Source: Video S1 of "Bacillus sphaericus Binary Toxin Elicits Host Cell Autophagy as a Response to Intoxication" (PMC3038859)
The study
Bin is a two-part toxin (BinA and BinB) that kills mosquito larvae after binding Cpm1, a GPI-anchored digestive enzyme on gut epithelial cells. The authors use MDCK cells (a dog kidney epithelial line) engineered to express mosquito Cpm1, so that the toxin can act on them, and study what it does inside the cells and where it travels.

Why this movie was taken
It is part of the basic time-course description of intoxication. Subconfluent MDCK-Cpm1 cells in complete medium at 37°C are exposed to an equimolar mixture of BinA and BinB (50 nM), which stays in the medium throughout. Single-panel, time-lapse phase-contrast video microscopy; there is no fluorescent marker and no untreated control in this movie. Frames are 15 min apart, from 45 min to 24 h after toxin addition (94 frames, played at 3 frames per second). No clock or scale bar is visible in the first and last frames, and the scale is not stated.

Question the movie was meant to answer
How do the appearance and behaviour of the cells change, if at all, during a day with the toxin, when, and in which cells?

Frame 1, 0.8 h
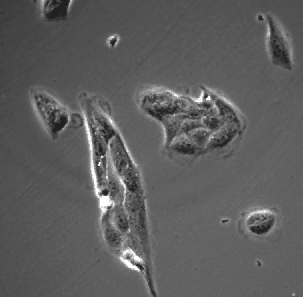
These MDCK cells are kidney epithelial cells that attach to the substrate, crawl on thin actin-driven lamellipodia, divide, and join through cadherin-based junctions into islands that would eventually close into a sheet. Their one mosquito part is Cpm1, held on the outer membrane leaflet by a GPI anchor. From other work, BinB does most of the receptor binding and BinA is needed for toxicity; the pair can permeabilise lipid membranes, and intoxicated larval gut cells develop vacuoles (PMC8402332). The experiment asks whether supplying the receptor makes these cells swell, vacuolate, detach or die, or whether they carry on while handling the toxin internally.

After 45 min with Bin, the population still looks like a living, motile epithelium. One long island and one compact island keep close cell–cell contacts, a small group lies beside the long island, and a few cells are isolated. Thin, ruffled lamellipodia fringe the islands and surround what looks like an isolated, closely apposed pair, so cortical actin is probably still working. The cytoplasm is granular, with a few small bright dots but no obvious large, clear vacuoles. Very bright, compact bodies on the long island could be rounded cells, dividing or dying, or debris. With no pre-toxin frame or untreated control, I cannot attribute them to Bin, and phase contrast cannot show whether toxin has bound or entered.

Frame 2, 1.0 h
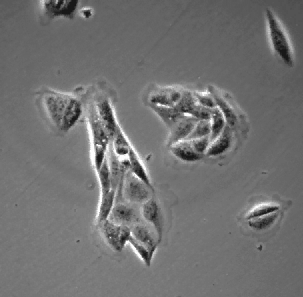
The islands are still remodelling actively, so an hour with Bin has not stopped the crawling machinery. The long island has pulled in its thin trailing tail and broadened at that end, where several cells now lie flatter behind a wide lamellipodium. Actin polymerisation at the free margin and actomyosin contraction of the tail probably drive this, while adhesion keeps the cells together. The change is more like that of 30–45 min elsewhere in the movie than of one 15-min step, and focus and position shift too, so the apparent speed should not be read as a burst of motility. The neighbouring small group has reached the island's upper end and now touches or nearly touches it.

The isolated pair is now split by a clear, straight cleft; they may be recent daughters, though no division was seen. Within the long island, a bright body lies between two small dark lobes, as in a cell finishing division, while the bright bodies seen earlier at the margin and lower end have gone or been replaced. Borders in the compact island are brighter, suggesting thicker or more rounded cells, or the focus shift. I see no convincing large vacuoles, and these changes fit ordinary MDCK motility; without a control, an early toxin effect cannot be excluded.

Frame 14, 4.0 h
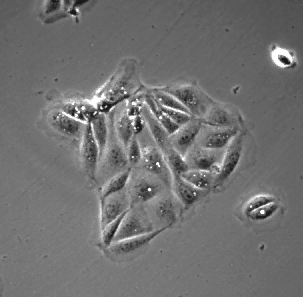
Many cells have begun to fill with phase-bright vacuoles. Scattered dots by about 1.5 h become clear clusters in several cells by 2–2.5 h. Some bodies simply enlarge: in the lower cell of the isolated pair, one faint spot at 2.5 h swells in place to a large, single body by about 3 h. Elsewhere, a flat central cell's few small bodies are replaced by one larger body at 4 h. Swelling of endosomal, lysosomal or autophagic compartments, with fusion in some cells, would explain both, though no fusion is resolved. Neighbours differ greatly, perhaps in Cpm1 level or toxin uptake. The timing fits a Bin effect, but without a control it is not proof.

The cells remain motile and adhesive: the two main islands touch at about 2.5 h and have joined into one sheet by 3.5–4 h, so vacuolation has not blocked actin-driven spreading or junction formation. The spindle-shaped single cell rounds abruptly by 2.2 h and at 2.8 h is two lobes, each with a dark centre, so it is most likely dividing. It is a single refractile outline again by 3.2 h, perhaps with its daughters still pressed together, and has not respread by 4 h. The bright body in the long island at 1 h was probably a dividing cell, since two small cells appear there and then flatten.

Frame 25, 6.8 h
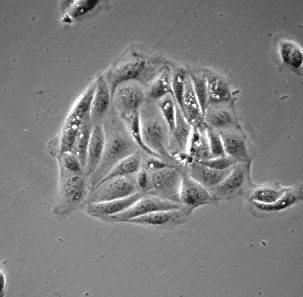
Cells carrying vacuoles can divide and hand them on. At 6.0 h the flat central cell that holds a single large body contracts; at 6.2 h it pinches in two, and by 6.5 h two small daughters lie apart, the bright body in one of them and none in the other. A second cell on the right side of the sheet splits into two dark bodies over the same quarter-hour, and a third contracts sharply at 6.8 h. Cytokinesis therefore continues, and a vacuole can be inherited by one daughter alone.

The vacuoles also turn over rather than simply accumulating. The cell at the sheet's upper margin, full of vacuoles at 4 h, holds about one by 5.2 h and looks largely clear by 6.2 h. Another flat interior cell also clears, and the large vacuole in the isolated pair has gone by 6.8 h, leaving small dots, whereas a cell at the opposite upper corner becomes densely vacuolated from about 5.8 h. Shrinkage, lysosomal processing or exocytosis could empty these compartments; phase contrast cannot separate them.

A heavily vacuolated marginal group turns refractile near 5 h, then flattens again within an hour, still vacuolated. The sheet becomes rounder and smoother-edged, probably through actomyosin tension across intact junctions, and the isolated pair crawls up to its edge. The refractile single cell respreads as two adjoining cells, as expected of daughters.

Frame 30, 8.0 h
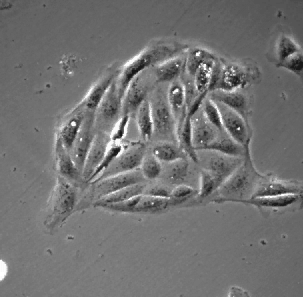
A wave of cell division runs through the sheet. In the broad, flat interior cell the nucleoli disappear at 7.2 h and a dark bar stands in the clear cytoplasm at 7.5 h, the look of condensed chromosomes on a metaphase plate. The cell then pulls in so fast that a gap opens at 7.8 h, and by 8.0 h two dark lobes meet at a bright point, as in late cytokinesis. The contracted site on the right side of the interior resolves by 7.2 h into two narrow, dark cells end to end, which then lengthen among their neighbours. At the lower margin, cells pull in from 7.0 h, turn refractile, and lie flat again by 8.0 h with small, oval cells among them, probably daughters. The two small cells made at 6.2 h also spread, and the bright body stays in only one.

Vacuolation still differs from cell to cell. The left marginal group drops from many vacuoles to about one prominent body, while two upper-right cells stay packed. The one at the corner nonetheless extends a ruffled lamellipodium, so its actin machinery works. The isolated pair now appears joined to the sheet. A cell at the field's edge has rounded up; its fate is unclear.

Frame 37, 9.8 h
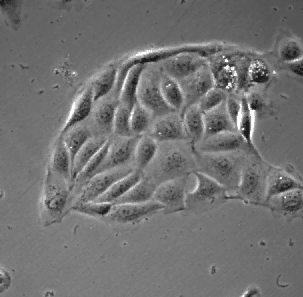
The sheet is mostly recovering its ordinary appearance, while heavy vacuolation is now confined largely to two neighbouring cells. The large body in the upper interior cell fades gradually to small dots, and the one in the left marginal group is lost as well; that cells clear without detaching, with Bin still present, suggests they can process or expel this material. The two upper-right cells stay packed, and the corner one draws in its ruffled lamellipodium and rounds up from about 9.2 h, perhaps an early sign of damage or simply contraction.

Division remains the best reading of the interior contraction: its two lobes separate by 8.2 h, spread and close the gap within about an hour. The rounded cell at the field's edge becomes two-lobed at 8.5 h and flattens by 9.8 h, also consistent with division. A right-margin cell contracts abruptly into a refractile spindle at 9.5 h; its fate is open. Along the upper margin, one cell stretches into a thin arc, probably under tension.

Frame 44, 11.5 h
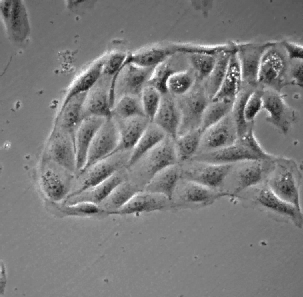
The right-margin cell that contracted into a spindle is dividing, which settles its fate: at 10.0 h it is pinched into two refractile lobes, and by 10.2 h these are two cells, an upper one with a dark, compact body and a lower one that keeps the small bright dot. The lower daughter flattens by about 10.8 h and the upper becomes a smooth oval beside the notch they leave in the margin.

The heavily vacuolated corner cell recovers its spread shape while still loaded: round at 9.8 h, it widens from 10.2 h and by 11.5 h is broad and flat, its vacuoles smaller and more scattered. My earlier suggestion of early damage now looks less likely; contraction was reversible, so its adhesions and cytoskeleton still work. Its packed neighbour instead narrows into a wedge, probably squeezed within the sheet. The lower-right pair gains a few bright vacuoles around 10.8–11 h and has mostly lost them by 11.5 h, so turnover continues.

One oval upper interior cell goes the other way, rounding and turning refractile from about 10.8 h with a small central vacuole cluster. It could be preparing to divide, being extruded or becoming injured.

Elsewhere the epithelium repairs and rearranges. The small gaps at the lower margin close by about 10.5 h, and interior cells slide past one another while keeping contact.

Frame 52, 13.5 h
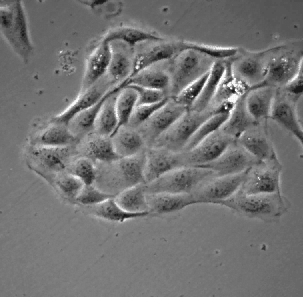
The most heavily vacuolated interior cell is reorganising and probably dividing. The wedge-shaped upper-right cell stays packed until about 12.5 h; at 12.8 h its vacuoles gather toward one end, leaving dark cytoplasm at the other. It then shortens into a crowded, very refractile mass at 13.2 h, and by 13.5 h the load lies in two groups, a cluster above and a few large bodies with dark cytoplasm below. Two groups suggest cytokinesis with vacuoles shared between the halves; collapse and death remain possible while the mass is this bright. Its corner neighbour now holds fewer bright vacuoles.

Vacuolation is also appearing elsewhere, so my view that it was confined to two cells no longer holds: from about 12.2 h bright bodies accumulate in an upper-left marginal cell and a thin cell beside it. The refractile oval interior cell neither divides nor leaves; it becomes a teardrop by 11.8 h and a spindle by 13.5 h, still vacuolated.

The sheet stays motile. Its smooth left margin breaks into angular, lamellipodial corners, while interior cells stretch into tails and slide past one another, probably under uneven traction.

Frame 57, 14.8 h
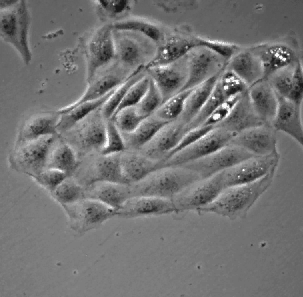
The crowded mass now resolves into two living, vacuolated cells. It separates from 13.7 h, and by 14.8 h an oval cell lies above a narrow one, each with dark cytoplasm around its own cluster of large bodies; the lower cell holds fewer, larger ones. Rounding, separation and respreading fit a division in which both daughters receive vacuoles, though no chromosomes are resolved and two overlapping neighbours could have pulled apart. A heavy load therefore need not kill the cell.

Vacuole load keeps changing in both directions. The upper-left marginal cell's bright bodies shrink to fine dots between about 14 and 14.8 h, while its thin neighbour keeps one large body among small ones. The corner cell, clearing earlier, contracts and becomes packed again by 14.8 h, so recovery is not lasting; contraction may concentrate existing vacuoles. The interior spindle shortens into a broader, still-vacuolated cell.

Meanwhile, the left margin advances and a contracted lower-margin cell spreads a broad lamellipodium, so actin-driven motility persists.

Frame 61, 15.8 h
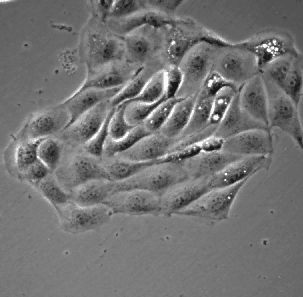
Contraction is again passing through cells that carry few or no bright vacuoles. A flat, elongated cell in the lower interior thickens by 15.2 h, is strongly refractile at 15.5 h, and by 15.8 h is pinched into a long and a short lobe. Cytokinesis is the likeliest reading, since earlier lobed cells respread, but the lobes are unequal, so toxin-triggered contraction or blebbing stays open. An upper interior cell shows a dark central band at 15.2 h, possibly condensed chromosomes, then narrows sharply; its division is not yet visible. Cells at the left margin also pull in behind a thin lamellipodium.

The vacuolated pair keeps intact, dark cytoplasm, supporting survival. The lower cell widens and its elongated bodies become two large, round ones, suggesting coalescence or relaxation as it spreads. The corner cell stays packed yet extends a broad lamellipodium, so its load does not disable actin. At the top, neighbouring cells spread into contact with the sheet, so junction building probably continues.

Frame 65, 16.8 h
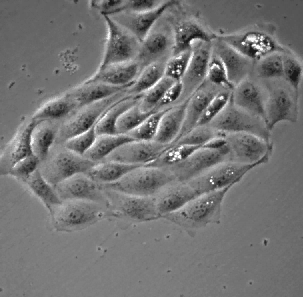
Vacuoles form in daughter cells just after they divide. The narrowed upper interior cell pinches into two lobes at 16.0 h; by 16.2 h these are separate dark cells with scattered bright bodies, and by 16.8 h both are spreading and crowded with them. While still broad and flat at 14.8–15.2 h their mother showed only fine granules, so rounding alone is unlikely to have revealed a load already there; an enlarged clip of this cell in a companion movie shows bright bodies rising from about one to eleven between 15.8 and 16.2 h. From other work, cells cut back membrane recycling as they enter mitosis, internalised membrane accumulates in endosomal structures, and recycling restarts by cytokinesis (PMC2198941). That surge of traffic could swell toxin-affected compartments, but this is a guess.

The unequal lobes in the lower interior also flatten, but only the longer one fills with vacuoles; the shorter becomes a slim, mostly clear spindle, so sister cells can differ.

Non-dividing cells change too: a small interior cell goes from a few bodies to a cluster, while an upper marginal cell loses its large one. In the earlier vacuolated pair, the lower cell elongates and its two large bodies give way to smaller ones. The corner cell stays packed yet spread, and left-margin cells extend a broad lamellipodium.

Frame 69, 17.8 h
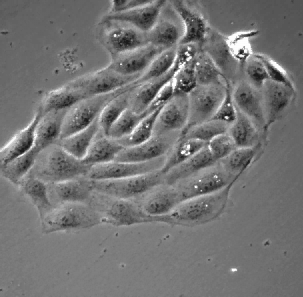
The most persistently vacuolated cell, at the upper-right corner, now seems to lose control of its shape and volume. It pulls in from 17.0 h, its many vacuoles give way to several much larger ones by 17.5 h, probably by swelling and fusion, and at 17.8 h it is a small, intensely refractile mass with a dark process left behind. This exceeds its earlier rounding and may be death or extrusion, but it has recovered before and could be contracting for division.

Beside the newly vacuolated daughters, another interior cell appears to enter mitosis. Stretched and flat at 16.8 h with only a few small bright dots, it shortens from 17.2 h, slides down between them, and by 17.8 h is a dark, rounded body with dots around its rim. It carries a light load as it rounds.

Elsewhere, vacuoles still come and go. The upper cell of the older vacuolated pair flattens and loses most of its large bodies, while its partner contracts around two. A top-left marginal cell gains bright bodies. The slim spindle daughter becomes a broad, pale, round cell by 17.2 h, either respreading or swelling, still without bright vacuoles.

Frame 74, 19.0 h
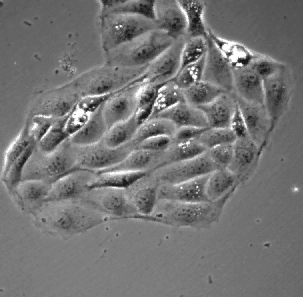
A second interior cell divides and its daughters fill with vacuoles at once. The dark, rounded cell beside the earlier daughters gives two cells at 18.0 h, one tucked against the upper daughter and one below a pale, domed bleb; each holds a few small bodies at 18.0 h and several large ones by 18.5 h. The mother had only small dots, so these compartments swell within about half an hour of cytokinesis.

Vacuoles can also build before a division. The broad upper-left interior cell, only finely granular before, narrows from 18.2 h, gathers bright bodies by 18.5 h and is packed with large ones by 19.0 h, when a narrower part is separating at its upper end. Contraction may concentrate them, but swelling and fusion are probable.

The upper-right corner cell survives its collapse so far. It stays compact and refractile until 18.2 h, then widens so that many vacuoles are resolved by 18.5 h, and at 19.0 h it is a loaded wedge against the sheet.

Other divisions leave clear daughters. A left-margin cell becomes two bright lobes at 18.2 h, then flattens; a lower-interior spindle pinches at 18.8 h and forms two spreading cells by 19.0 h. Another spindle has just contracted below, its fate open.

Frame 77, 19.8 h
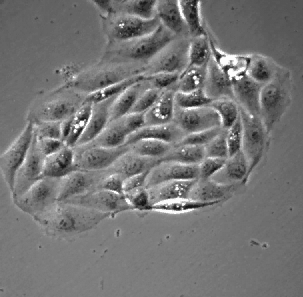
Division distributes existing vacuoles as well as cells. The upper-left interior cell, packed at 19.0 h, is two separate bodies by 19.2 h; by 19.8 h these are a thin spindle with a few bright vacuoles and an oval cell holding most of the large ones. Its load built up as it narrowed for division, so rounding may have concentrated some of it. The lower-interior spindle also divides: it shows two dark transverse bands at 19.2 h, probably separating chromosomes, and is two small, largely clear cells by 19.8 h.

Between divisions, compartments keep changing. In the central daughter born at 18.0 h the vacuoles gather in a crescent around its likely nucleus by 19.8 h, while the top interior cell and a lower one lose most of theirs, by shrinkage, processing or release. The corner cell stays compact, refractile and full of large vacuoles, one of them growing well beyond the rest, so its recovery has stalled.

At the lower-right margin, a broad cell retracts its lamellipodium by 19.5 h into a refractile strip, perhaps before division or from injury. A left interior cell has thickened around a dark central band by 19.8 h. Left-margin cells meanwhile spread outward.

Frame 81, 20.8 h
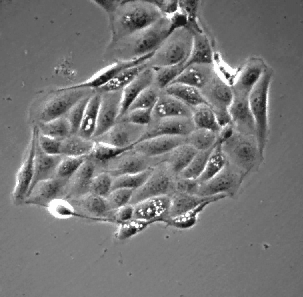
Two open contractions now resolve mostly as division. The lower-right marginal strip becomes lobed at 20.0 h and two separate cells by 20.5 h, both carrying clustered vacuoles, so division fits better than injury. A left interior cell with a dark central band pinches at 20.0 h and forms two spreading cells. A right interior cell draws out at 20.0 h and at 20.2 h is an intensely refractile body with two dark centres, as in late division; it then shrinks to small dark remnants, perhaps two small daughters, though extrusion or death is possible.

In the corner cell, one vacuole swells until it dominates the cell as a ring-like compartment at 19.8–20.2 h, with a second large body and several small ones still beside it, probably fed by fusion. Within the next 15 min it is gone and the cell collapses, leaving a thin refractile crescent by 20.8 h. It may have emptied or ruptured the compartment, or be dying.

Vacuoles multiply in a lower interior cell without visible division and in the upper-left spindle daughter as it widens. The broad lower-left marginal cell retracts its lamellipodium and rounds by 20.8 h on a trailing tail, as does a top cell; their fates are open.

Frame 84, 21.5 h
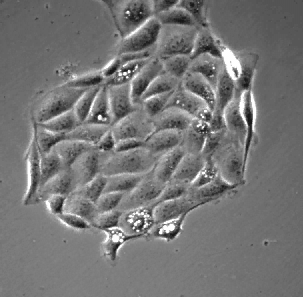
Several open contractions now resolve as probable divisions, and vacuoles become conspicuous in only some of the daughters. The rounded lower-left marginal cell pinches at 21.0 h and is two dark, largely clear cells by 21.5 h. A left interior cell narrows to a bright junction, then becomes two clear cells end to end, and the upper marginal arc also splits. By contrast, a granular right interior cell rounds abruptly at 21.0 h, is strongly refractile at 21.2 h, and gives two small bodies crowded with vacuoles by 21.5 h, consistent with cytokinesis, though injury is possible. The small dark remnants beside it spread into cells, so daughters now look likelier than death.

The lower interior cell's vacuoles ring its probable nucleus, while those in the lower-right marginal cell merge into larger masses, perhaps by fusion or crowding. The corner cell condenses from a crescent into a compact, refractile body, still attached, its viability uncertain. A right-margin cell narrows into a spindle, its fate open.

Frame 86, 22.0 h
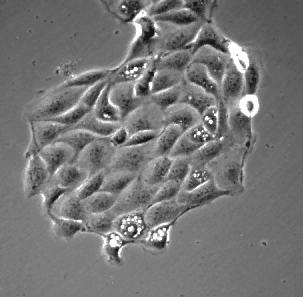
The newly separated right interior pair now behaves like living daughters, strengthening the case for division over injury: both spread, gain a distinct border and show dark cytoplasm around their vacuoles by 22.0 h. The upper daughter now has a few large bodies where it had a cluster of smaller ones, perhaps through fusion or shrinkage of some, while the lower keeps many. Two granular cells just above lose most of their fine bright bodies, so clearance continues nearby.

The lower-right marginal cell widens behind a thin lamellipodium and its merged masses resolve into separate vacuoles, so crowding now explains them better than the fusion I offered. The lower-left daughters and the left-margin strip also flatten.

New contractions begin elsewhere. The right-margin spindle rounds by 21.8 h on a thin retraction fibre, as does a broad clear cell at the upper neck, which is irregular by 22.0 h; an upper interior cell narrows sharply. Mitosis is likely, but none has visibly divided. The corner cell stays compact and refractile.

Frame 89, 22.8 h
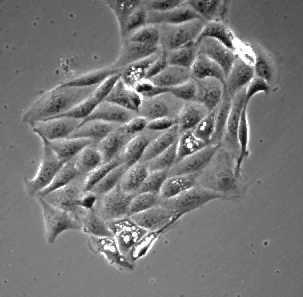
Cells that carry few or no bright vacuoles complete division, and their daughters stay largely clear, so nearly a day with Bin has not blocked cytokinesis. The rounded right-margin cell forms two refractile lobes joined by a narrow bridge at 22.2 h; by 22.5 h these are separate dark cells, which lengthen along the edge. The upper-neck cell likewise flattens into two adjoining cells. The narrowed upper interior cell rounds at 22.2 h and gives way to two dark bodies by 22.8 h, probably daughters, though one may belong to a neighbour.

Vacuolated cells follow separate courses. In the right interior pair, the lower cell contracts around fewer, larger bodies, through fusion or crowding, while the upper keeps two. A cell below loses much of its bright load. At the lower margin, the loaded cells draw together, closing the gap between them; one contracts into a refractile strip, its fate open. A lower-left interior cell becomes small and dark, perhaps entering mitosis or injured. The corner cell remains compact.

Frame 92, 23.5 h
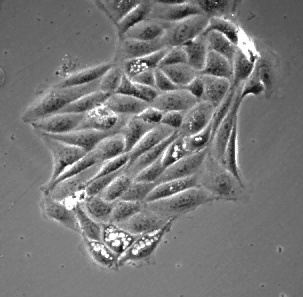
One cell low in the sheet, near the left margin, now appears to be dying. Small and dark at 22.8 h, it is broken into dark and refractile, rounded pieces by 23.0 h, and a compact, uniformly bright cluster remains at 23.5 h. Dividing cells elsewhere in the sheet show dark centres inside their bright rims and soon flatten; these bodies show no such centre. Condensation followed by fragmentation suggests apoptosis, although an abnormal mitosis could still recover. It carried no conspicuous vacuoles beforehand, so vacuole load does not obviously explain its fate, and without a control Bin cannot be blamed.

The heavily vacuolated cells survive alongside it. The refractile strip at the lower margin widens without dividing and resolves into a spread cell full of separate vacuoles, packed against its two loaded neighbours; its contraction was reversible. The two dark upper interior bodies flatten into polygonal cells, supporting their reading as daughters. The right interior pair keeps a few large bodies, and the corner cell remains refractile and attached.

A granular patch beside the dying cell at 23.2 h and one over the left interior cells at 23.5 h are probably the same drifting debris, perhaps shed by the dying cell, rather than new vacuolation.

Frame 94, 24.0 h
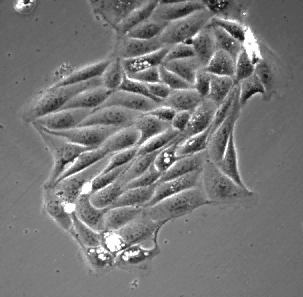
The probable dying cell has now resolved into two compact, refractile bodies, separate by 23.8 h and still rounded at 24.0 h, while neighbours fill the space between them. They have stayed uniformly bright for about 45 min without a dark centre or any spreading, whereas the right-margin daughters began to flatten within about 15 min, so apoptotic fragments remain the likeliest reading; two abnormal daughters are possible.

Vacuolated cells still diverge. The middle loaded cell at the lower margin contracts again, its separate vacuoles crowding into one refractile mass, which may be reversible since its right neighbour respread from a similar state. That neighbour draws inward, opening a gap spanned by a taut cell edge. In the right interior pair, the upper cell loses most of its large bodies, through shrinkage, processing or release, while the lower rounds around a few. By contrast, the upper-left daughter born near 19 h is still packed after about five hours. The granular patch has left clear cells beneath, confirming debris.

After 24 h with Bin, the sheet is larger, cohesive and mostly free of large vacuoles. Vacuolation thus appears patchy, reversible in many cells but lasting for hours in a few, with division continuing and little clear death, though no control proves toxin causation.

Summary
MDCK-Cpm1 cells form a motile, dividing epithelium that actin protrusion spreads and cell–cell junctions hold together; Cpm1 should let them bind Bin. At 0.8 h they were granular, without obvious large vacuoles. Bright vacuoles appeared by 2–2.5 h and became numerous or large in some cells by 4 h, probably as endosomal, lysosomal or autophagic compartments swelled and, in some cells, fused. The islands joined meanwhile. From about 5 to 10 h many cells cleared without detaching, leaving heavy loads mainly in two neighbours. Division continued throughout, including a wave at 6–8 h, and vacuolated cells divided too: at 6.2 h one large vacuole passed to a single daughter. Vacuoles reappeared from 12.2 h and became widespread inside the sheet around 16–21 h, when several mother cells with few or no vacuoles produced daughters that filled with them within about half an hour. They then declined, although a few cells stayed packed for hours. One cell probably died near 23 h, and the corner cell's viability is uncertain. By 24 h the sheet was larger and cohesive. Toxin itself was never visible here, so its uptake and clearance remain inferred.

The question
The movie answers partly. It clearly shows when and where appearance changes: bright vacuoles are absent at 0.8 h, clear by 4 h, largely restricted to two packed cells at 9.8 h, scattered through many cells at 16.8 and 20.8 h, and confined to a few, some very full, at 24 h. Separately resolved bright spots follow the same course (about 4 at 0.8 h, 28 at 4.2 h, 7 at 12.2 h, 29 at 20.8 h and 15 at 23.8 h), a count that misses most vacuoles in packed cells. Vacuoles affect a changing minority, in the interior and at margins, often daughters of a recent division, and are often reversible. Crawling, cohesion and division continue, with little clear death. The movie cannot prove that Bin causes vacuolation, whether it alters division or death rates, or what the vacuoles are: it has no pre-toxin frames, untreated or Cpm1-negative control, or marker.

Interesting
First, vacuoles often form just after division. Two interior cells that showed only fine granules or small dots while flat gave vacuole-filled daughters after 16.0 and 18.0 h, as did a third at 21.5 h; companion movies show the same in nutrient-free medium. The link is not strict: divisions at the left margin at 18.2 h and right margin at 22.2 h gave clear daughters, sisters can differ (16.8 and 19.8 h), and the upper-left cell loaded before separating. Confidence in the timing is good, in the cause low. Membrane traffic that slows in mitosis and restarts at cytokinesis could swell toxin-affected compartments. Track lineages with chromatin and LAMP1 markers, comparing untreated cells.

Second, cells clear while Bin remains outside, yet vacuolation later returns elsewhere. Clearance in individual cells is fairly certain; the late return may partly reflect which cells divide, or repeated intoxication. In a companion movie with labelled BinA and BinB, daughters vacuolate after division while toxin signal gathers in compact spots and some vacuoles look dark, so vacuoles need not be toxin stores. Combine labelled Bin, Cpm1 measurement and single-cell tracking with toxin washout, and test lysosomal, autophagy and exocytosis inhibitors.

Third, the upper-right corner cell repeatedly contracts and respreads while loaded, then one ring-like vacuole dominates it at 19.8–20.2 h, vanishes within 15 min, and the cell stays compact. Vacuole growth may eventually overwhelm its volume control, but this is one cell and its viability is unknown. Image a membrane dye, LAMP1 and a viability dye in three dimensions.

